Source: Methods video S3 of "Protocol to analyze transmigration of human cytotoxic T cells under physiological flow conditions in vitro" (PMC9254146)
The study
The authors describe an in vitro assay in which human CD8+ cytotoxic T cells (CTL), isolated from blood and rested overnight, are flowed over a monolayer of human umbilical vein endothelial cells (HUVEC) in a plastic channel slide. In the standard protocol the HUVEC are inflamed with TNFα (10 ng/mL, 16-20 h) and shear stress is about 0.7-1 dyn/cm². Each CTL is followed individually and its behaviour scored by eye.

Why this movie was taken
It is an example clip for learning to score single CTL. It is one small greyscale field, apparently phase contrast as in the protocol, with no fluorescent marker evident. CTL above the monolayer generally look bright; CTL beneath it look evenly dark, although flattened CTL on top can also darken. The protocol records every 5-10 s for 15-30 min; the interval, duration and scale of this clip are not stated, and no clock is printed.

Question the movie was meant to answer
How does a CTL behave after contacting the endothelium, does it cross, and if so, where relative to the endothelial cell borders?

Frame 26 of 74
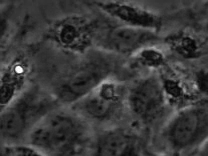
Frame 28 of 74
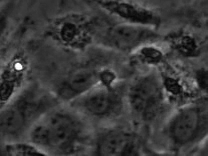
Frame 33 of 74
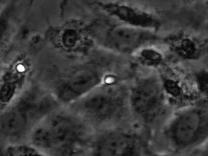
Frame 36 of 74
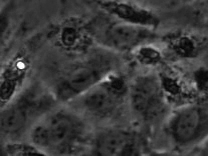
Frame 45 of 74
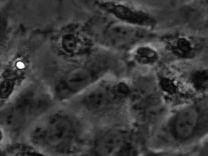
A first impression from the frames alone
The CTL retracts and rounds up to its brightest state since capture just before passing below. The CTL goes from a stalked teardrop (28-30) to a ringed bright body (32-34), then to a dark lobe (36). Static bright cells elsewhere do not brighten with it, so this is a real height gain. Crossing is usually pictured as starting from a flat, polarised, probing cell. Rounding could be contraction that builds pressure for squeezing through, a pause for an opening, or near-detachment. The movie shows the order of events, not their cause.

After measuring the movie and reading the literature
Crawling T cell rounds up before crossing
One T cell that had crawled flat over blood-vessel lining cells pulled itself into a small bright ball on a cell border for three frames, then slipped under the cell it had just crawled across, a stop-and-round step already described for leukocytes.

Tests missing first: no junction marker, no z-stack, no CTL myosin signal and no route-labelled set of crossings exist in these movies, so the cause of rounding and its frequency by route cannot be tested. The test that could be run, whether rounding marks crossing elsewhere, came out mixed.

What is seen, in 1 of 1 followed CTL: the cell lands bright, flattens within two frames and crawls with a dark outline over one endothelial cell. At frames 27-30 it passes over that cell's upper-left border, trailing a thin stalk. By 32 its front and stalk have gone and it is a small ringed ball at the border. At 35 a dark lobe appears down-right; by 36 nearly all the cell is dark.

The brightening is real. The core rises from 159 at frame 30 to 233, 246 and 213 at 32-34, against a crawling maximum of 154 and 230-253 at capture; a static bright cell keeps its bright area. The bright patch is at most half its size at capture. Frame 31 is a duplicate, leaving three independent frames. The future lobe area is unchanged through 33, dips at 34 and falls sharply at 35-36, so rounding precedes visible crossing with at most small overlap. Thickening is inferred from phase brightness.

The first reader missed that the cell reverses: it overshoots the border, retracts, and appears to go under the cell it came from. Rounding then looks like the depolarised middle of a turn. Both features are in print: PMC8437435 states that leukocytes take a round appearance before leaving, and reports that about 40% of neutrophils turn at the junction and exit beneath the cell they crawled on. The premise that crossing usually starts from a flat cell is therefore weak.

Against a general rule: in mmc1 about 4 of 11 usable crossings re-brighten by eye and about 7 do not, from a selection biased to bright cells. In mmc9 one crawling CTL near a border rounds and stays above for nearly a hundred frames. The followed cell itself brightened more weakly at frames 14 and 24 without crossing. One transcellular cell in mmc4 visibly re-expands its bright core before going under, but its pixel count includes halo.

The contraction-pressure idea is untested. Myosin IIA helps complete nuclear passage while the ringed body is still above (PMC3777879), making it plausible only.

The legend for this clip says the CTL keeps a migratory shape before and during diapedesis; these frames show a short exception. That is a scoring caution from one cell; the underlying behaviour is known.

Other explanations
1. The bright dome is the trailing body of a cell whose front is already inserted (about 20% as the whole account; likely overlapping from frame 34). For: dark dot near the stalk tip from 29; faint lobe darkening at 34; myosin IIA acts around and behind the not-yet-crossed nucleus (PMC3777879). Against: lobe area unchanged through 33; the lobe at 35 arises beside the dome, not clearly from the dot.
2. Near-detachment under flow (about 5%). For: the stalk is lost and the body rounds. Against: it moves only a few pixels and then crosses.
3. Flattened apical CTL misread as crossed (about 3%). Against: it stays dark and compact through frame 74 in the supplied sheets.
4. Focus, gain or saturation artefact (about 2%). Against: static bright cell stable.
Separate question of cause: active contraction building pressure to squeeze through is compatible with the main account and rival 1, but untested; it needs CTL myosin imaging and CTL-only inhibition, which these movies cannot supply.

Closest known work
Nearest: PMC8437435 (opened by keyword): says leukocytes change crawling morphology to a round appearance before exit (citing Shulman 2009, which I did not find or read), and measures about 40% of neutrophils reversing at the junction and exiting beneath the cell they crawled on. Same: rounding and reversal. Differs: neutrophils for the measurement; no phase-brightness trace. Left as new: only a frame-by-frame trace in one human CTL, and its mismatch with this protocol's legend.
PMC3777879 (opened by keyword): T cells under flow in phase contrast; ring loss and stepwise darkening score crossing; myosin IIA is needed to finish nuclear passage. Differs: no pre-crossing brightness peak in the passages read.
PMC6581778 (opened by keyword): lymphocytes often round up before turning in lymph-node tissue, and narrow to an hour-glass during crossing. Differs: that rounding is interstitial.
PMC5810271 (opened by keyword): T cells insert and sometimes withdraw protrusions at junctions. Differs: no rounding in the passages read.
PMC8121105 (opened by keyword): T-cell protrusions probe before nuclear crossing. Differs: no rounding in the passages read.

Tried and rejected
A fixed 25x25 px bright-pixel count was contaminated by border halo and its static-cell box cut the cell; replaced in a check. Thresholded CTL outlines merged with endothelial texture, so no roundness number is given. The mmc9 area series fails the same way (halo), and the mmc4 box count includes halo; images are the better evidence for both. A first automatic crossing search in mmc1 gave 428 mostly false events; the stricter one gave 16, about 11 usable by eye; its per-event area series jumps to neighbouring cells in some events, so the 4 of 11 rests on the strips. Shulman 2009 and Schoppmeyer 2022 were searched for and not found.

